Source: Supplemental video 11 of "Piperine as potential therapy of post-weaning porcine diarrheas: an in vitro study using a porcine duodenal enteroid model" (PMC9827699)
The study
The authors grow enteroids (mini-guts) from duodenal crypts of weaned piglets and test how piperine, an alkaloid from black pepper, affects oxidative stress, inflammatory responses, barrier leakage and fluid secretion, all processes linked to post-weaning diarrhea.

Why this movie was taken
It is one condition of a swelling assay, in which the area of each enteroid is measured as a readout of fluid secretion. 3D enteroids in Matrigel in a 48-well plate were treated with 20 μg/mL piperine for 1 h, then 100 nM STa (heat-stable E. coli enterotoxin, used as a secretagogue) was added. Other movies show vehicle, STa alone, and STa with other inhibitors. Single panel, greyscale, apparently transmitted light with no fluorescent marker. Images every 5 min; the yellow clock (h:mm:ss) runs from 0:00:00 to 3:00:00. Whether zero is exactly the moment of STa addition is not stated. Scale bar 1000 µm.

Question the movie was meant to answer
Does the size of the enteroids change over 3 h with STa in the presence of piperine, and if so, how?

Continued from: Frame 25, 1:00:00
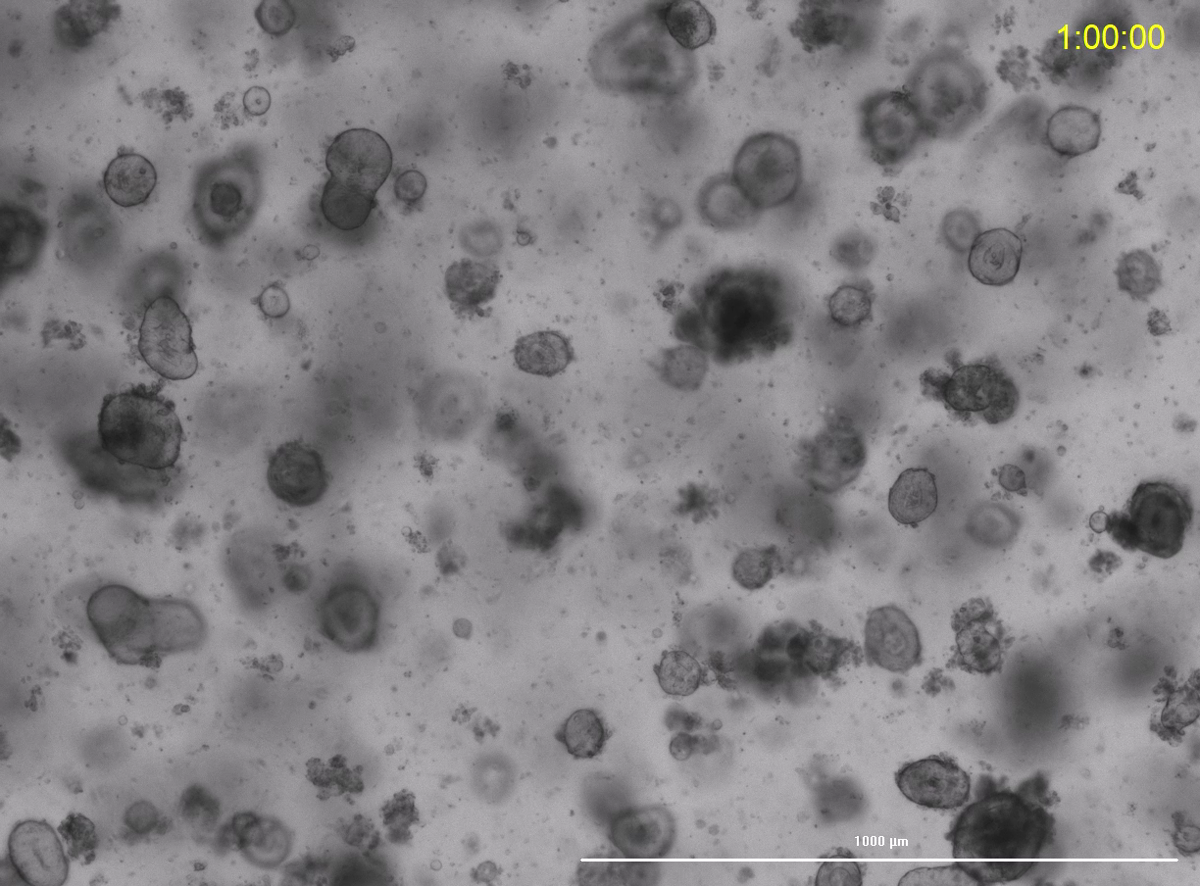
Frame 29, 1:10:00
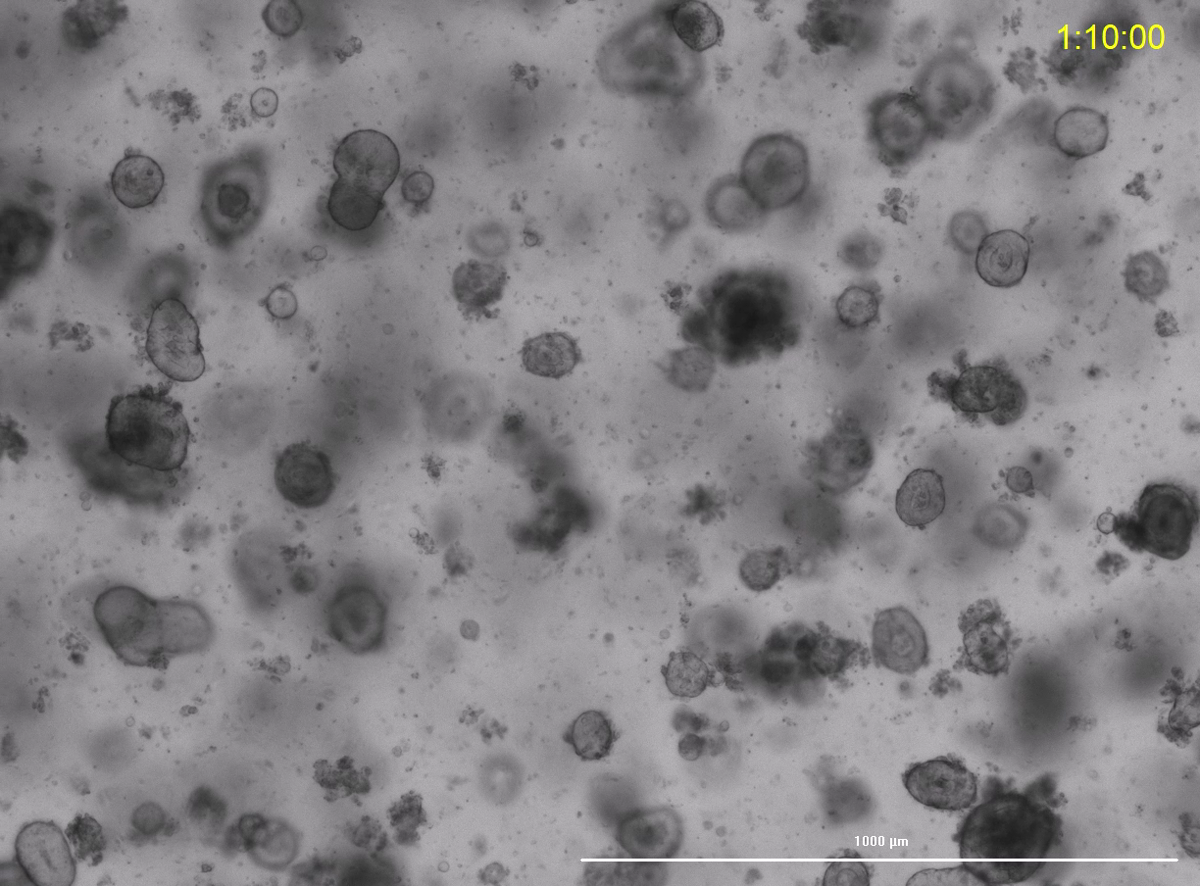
The oval cyst with the faded plug has enlarged a little more at 1 h 10 min, while the population as a whole still shows only small net fluid entry. That cyst has gained about 1 µm in diameter in ten minutes, bringing it to roughly 5% above its early area, and contours are becoming distinct where the plug used to be. The angular cyst holds the size it reached at one hour. The notched enteroid's shallow indentation does not change over this interval. The whole field moved together by roughly 12 µm, so this was not migration.

Even in the cysts that grow, the radius gain is under about 2 µm, so average net entry is below roughly 0.17 µL per cm² of wall per hour. Breakdown of the toxin is an unlikely reason for so little secretion, since STa is known to be held compact by three disulfide bonds [PMC3153287]. Its cGMP signal could still be brief, because phosphodiesterases degrade cGMP. Piperine could be limiting secretion at or beyond the receptor, but a poor response to STa itself remains possible without the STa-alone comparison.

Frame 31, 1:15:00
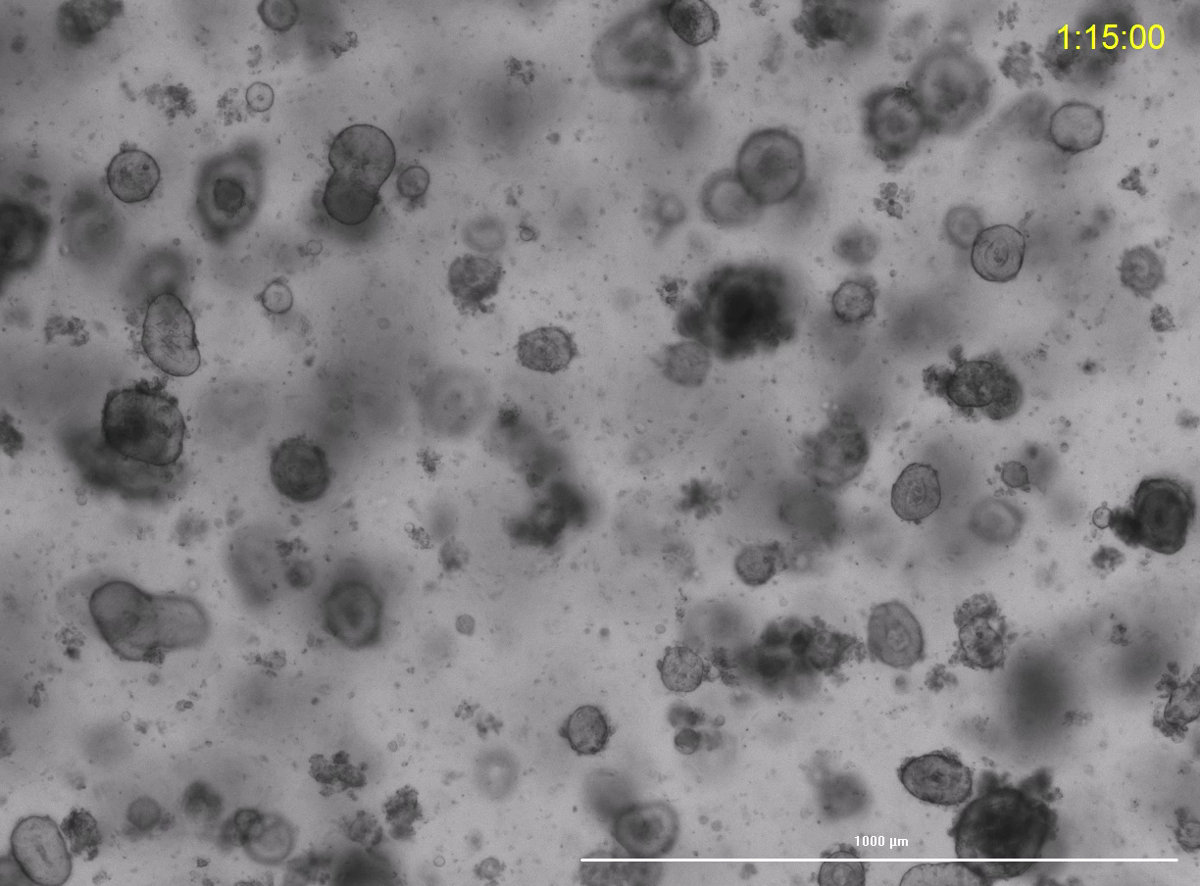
The enteroids change too little between 1 h 10 min and 1 h 15 min to show fluid movement over five minutes, although a few keep the small enlargement they have built up. The two sharpest oval cysts keep both axes to within about 2 µm across this step. One of them remains about 6% above its early area, a total too large to be a single-frame edge error. The whole field again moved together by roughly 10 µm, carried by the gel or stage.

The notched enteroid's indentation is shallower than it was in the first half hour, with no sharp change in this step. Unfolding lets a lumen take in fluid before its wall has to stretch, so a little filling would explain it, though relaxation of the wall is also possible.

The inner contours of the oval cysts keep their spacing from the rim over these five minutes. They were not distinct in the first frames, so they may mark small lumens that opened earlier. Strong but incomplete suppression by piperine fits, but so does a weak STa response.

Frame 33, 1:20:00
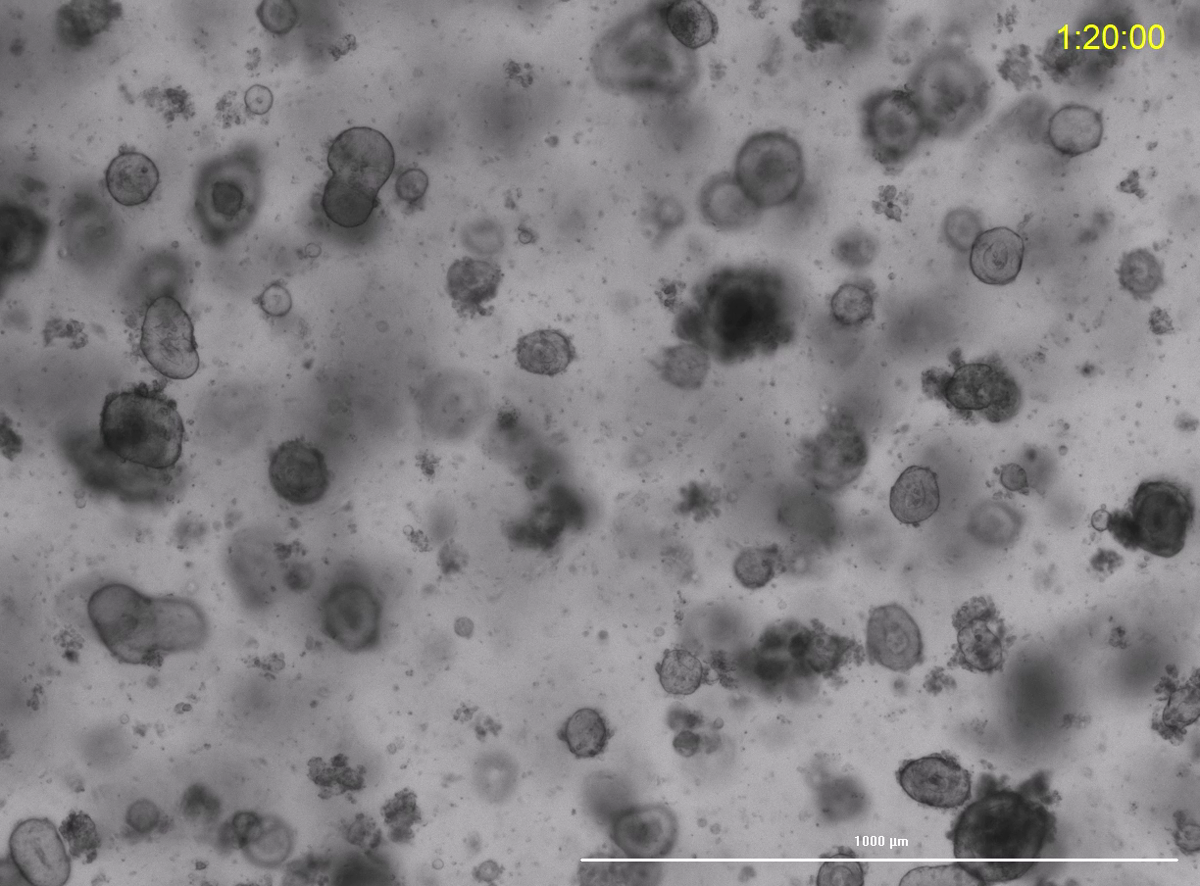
A few enteroids continue to enlarge slowly at 1 h 20 min, so secretion into their lumens is slightly ahead of absorption and leakage, while the others remain near balance. The angular cyst is now about 8% and the sharpest oval cyst about 7% above its early area. The step since 1 h 15 min is too small to measure by itself. The median measured enteroid has gained only about 2%, and one smooth round cyst has gained nothing. The whole field moved together by about 5 µm, which was not migration.

The smooth, slow change also argues against a less obvious way of staying small. In another pig enteroid study, spheroids stretched by secretion could burst and release their fluid [PMC8235647], which would reset their size. No in-focus cyst here suddenly shrinks, creases or releases its contents between these frames. The debris-fringed enteroids also keep their attached clumps, with no new burst of cell shedding that would suggest acute injury. Piperine holding down net secretion still fits, but so does a weak response to STa; this interval does not separate them.

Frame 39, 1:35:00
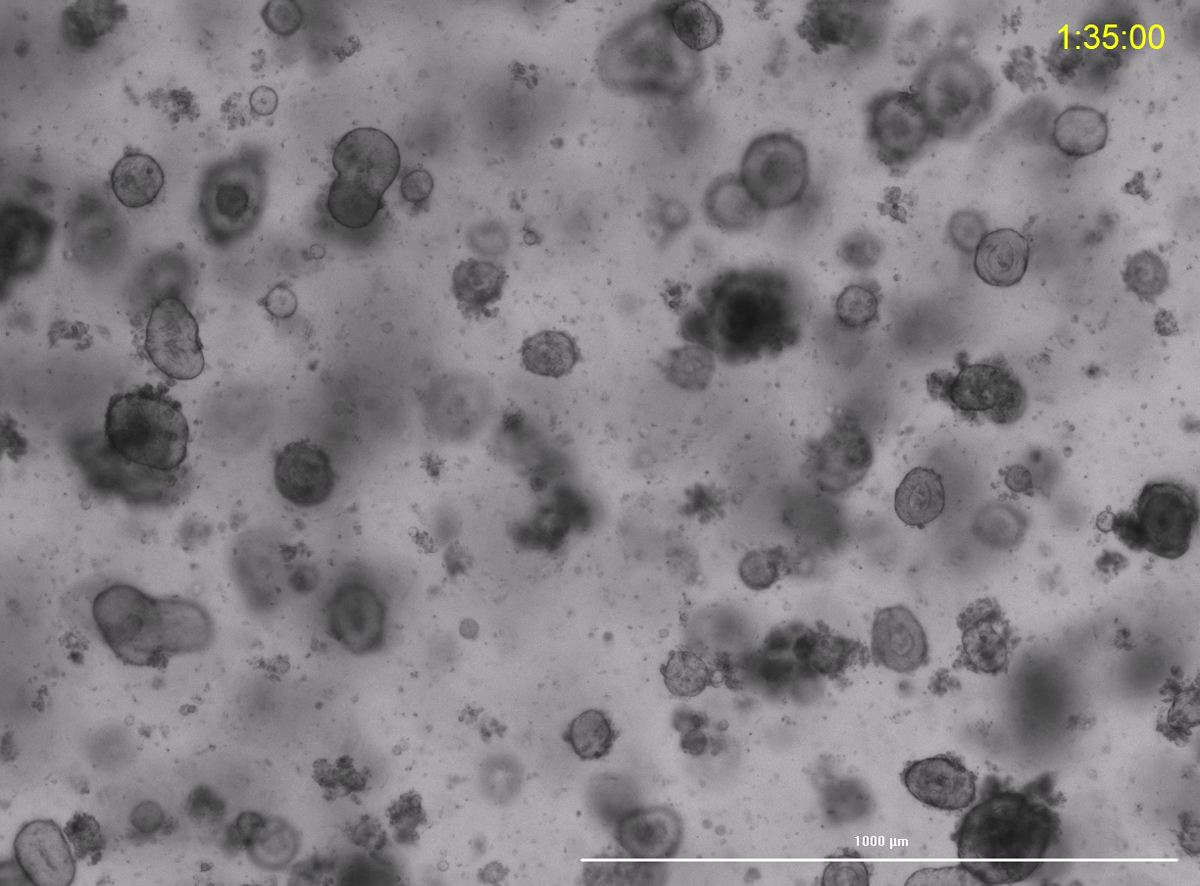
The slow enlargement of a few enteroids continues at 1 h 35 min, so their epithelium is still adding a little net fluid to the lumen. The angular cyst is now about 10% and the sharpest oval cyst about 8–9% above its early area, while the median gain is only about 3%. The inner contours of these cysts are also crisper. Surrounding structures have not sharpened with them, so a slightly wider or clearer lumen is more likely than refocusing of the whole field.

Because the sacs are closed, even slow secretion should add up unless absorption or leakage removes it. The most responsive cyst has gained about 2 µm in radius, an average net entry near 0.14 µL per cm² of wall per hour, and most others take in less.

Secretion also needs chloride loading across the basolateral membrane, usually by NKCC1 using the sodium gradient made by Na⁺/K⁺-ATPase. Piperine could therefore act on this supply as well as on cGMP signalling or CFTR. Intact walls argue against gross injury but do not show that this transport machinery is fully working.

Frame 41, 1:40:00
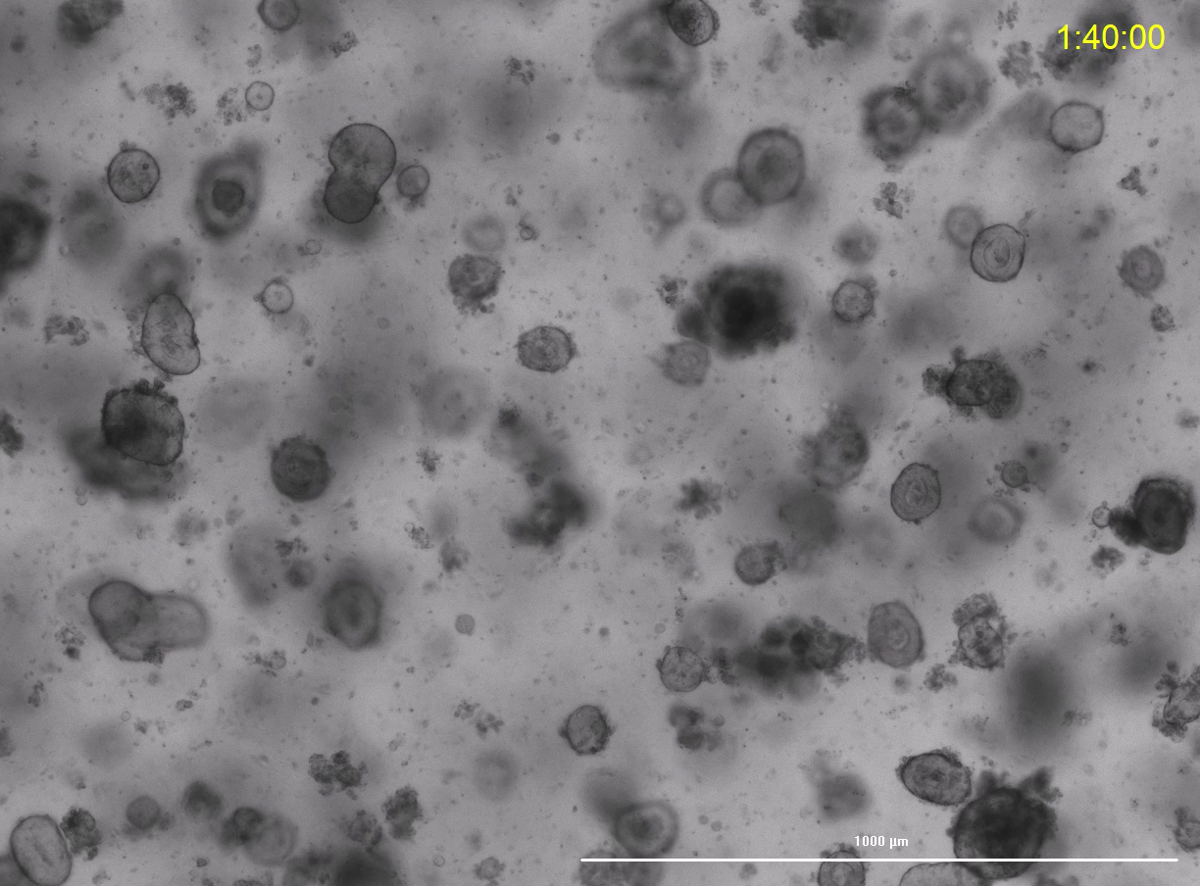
The enteroids show no measurable change over the five minutes to 1 h 40 min, and the few that have enlarged keep what they gained. In the two sharpest oval cysts, both axes match the previous frame to within about 2 µm. The whole field moved together by about 10 µm, so this was not migration. The illumination is briefly dimmer here, so darker interiors should not be read as denser cells.

The inner contours, roughly 35–50 µm across, offer a check on whether fluid caused the growth. If they mark the apical surface, the wall is about as thick as a columnar epithelium and the lumen is small. A cyst about 90 µm across that gains nearly 2 µm in radius takes in a volume comparable to the whole space inside such a contour. The appearance of these contours where the interior was first dense therefore agrees with small lumens having opened. They could instead surround luminal debris or be optical edges. Net secretion is low but probably not zero in these cysts, which does not distinguish incomplete piperine inhibition from weak STa signalling.

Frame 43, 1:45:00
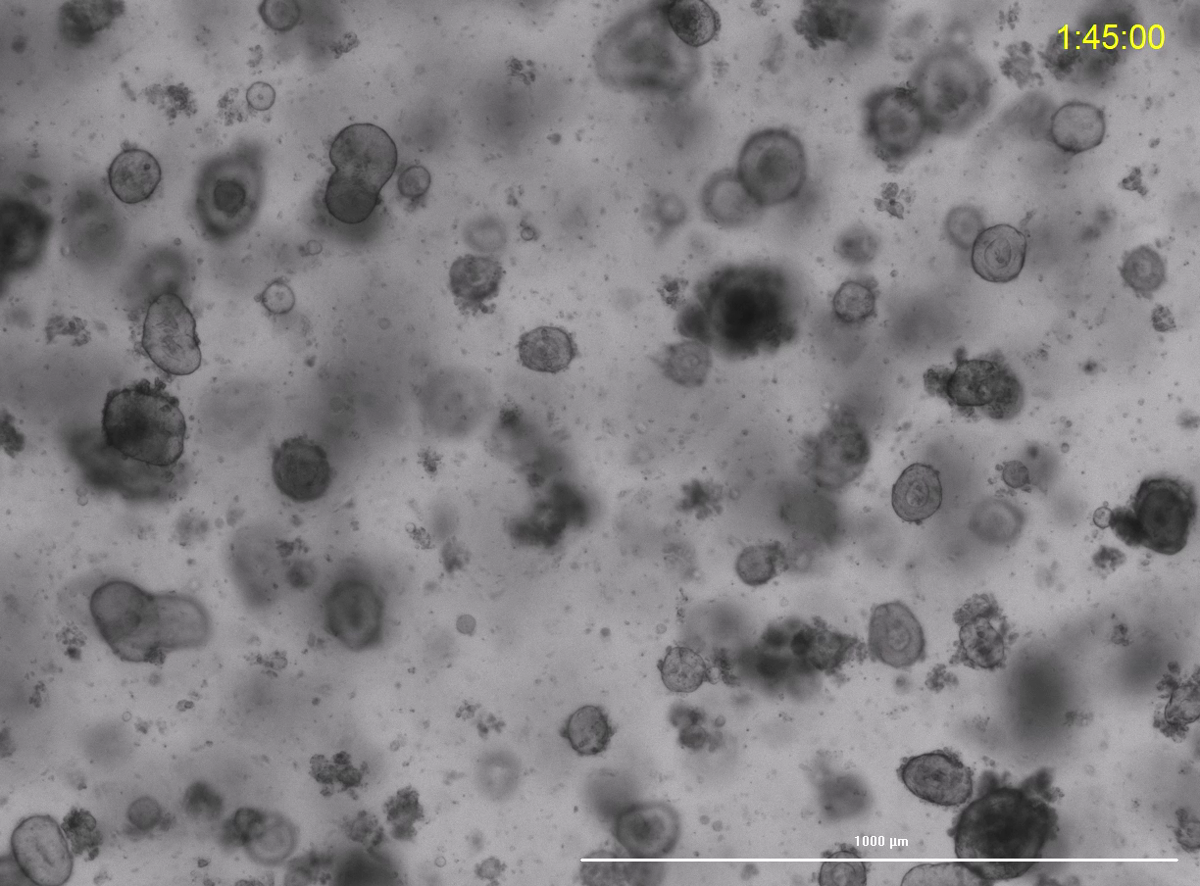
The enteroids again change too little to measure over the five minutes to 1 h 45 min, so any net fluid entry is very slow. The two sharpest oval cysts, roughly 85–95 µm across their short axes and 105–120 µm along their long axes, keep both to within about 2 µm. The notched enteroid keeps its now shallow indentation, and the small shift of the whole field carried all the enteroids together.

The inner contours of the oval cysts also keep their size over this step and still enclose the same central material. If they mark the apical surface, a doubling of luminal volume would widen them by about a quarter, or roughly 10 µm, which is not seen here. The walls remain intact, without new shedding or collapse.

The angular cyst remains about 10% and the sharpest oval cyst about 9% above its early area. Net secretion is therefore weak and unequal between cysts rather than absent. This interval adds no way to choose between partial piperine inhibition and a weak STa response.

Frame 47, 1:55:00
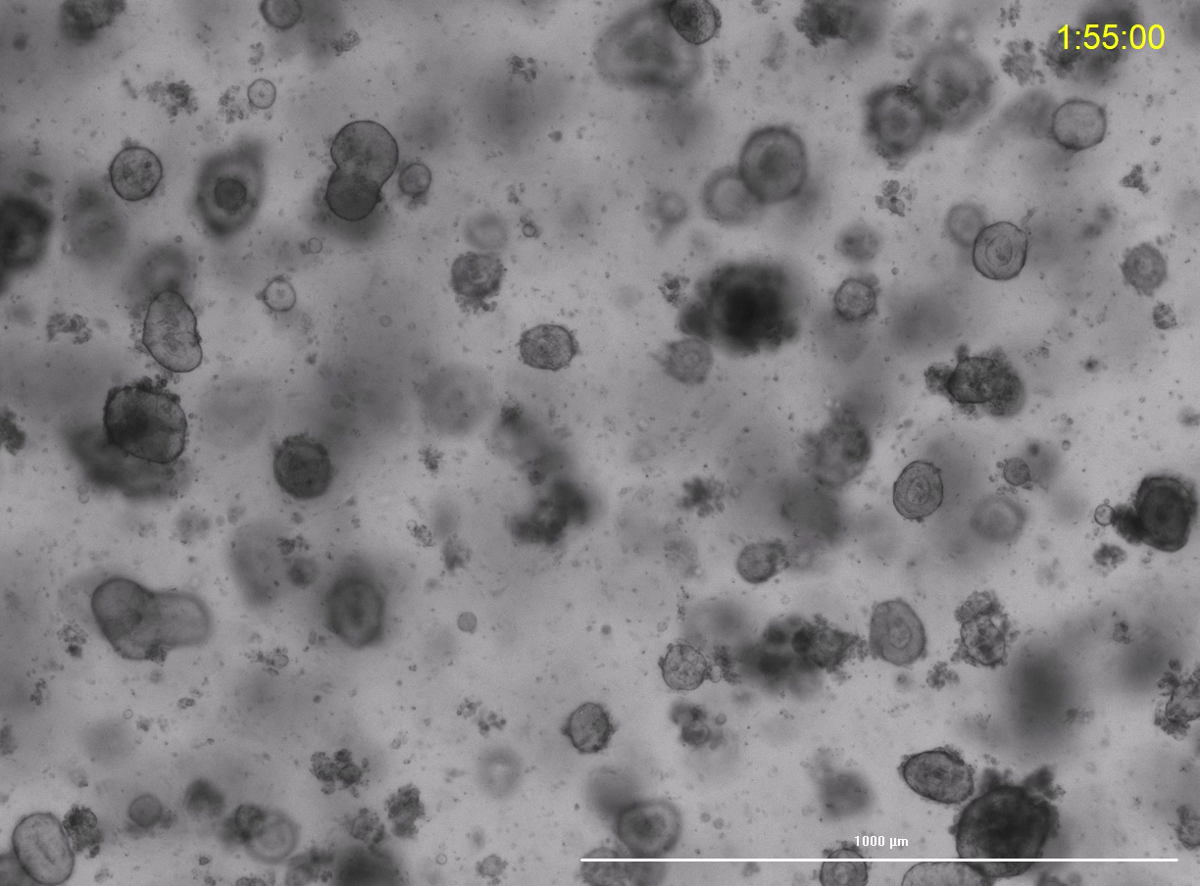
The enteroids show almost no further change at 1 h 55 min, and the few that have enlarged hold their small gains. The angular cyst is about 10–11% above its early area and the sharpest oval cyst about 9%, while the median measured enteroid has gained only about 3%. Steps within this ten-minute interval are below edge uncertainty. The whole field moved together by only about 5 µm.

The most responsive cyst has gained about 2.5 µm in radius since the start, an average net entry near 0.13 µL per cm² of wall per hour. Such a small gain need not be caused by STa. In the study's vehicle movie, single enteroids also drift upward by several percent over the same time, through ordinary secretion, cell growth or flattening of the wall. The movie therefore cannot assign this growth to the toxin. The walls stay intact, with no new collapse or burst of shedding. Piperine restraining secretion still fits, as do weak STa signalling and loss of fluid nearly as fast as it enters.

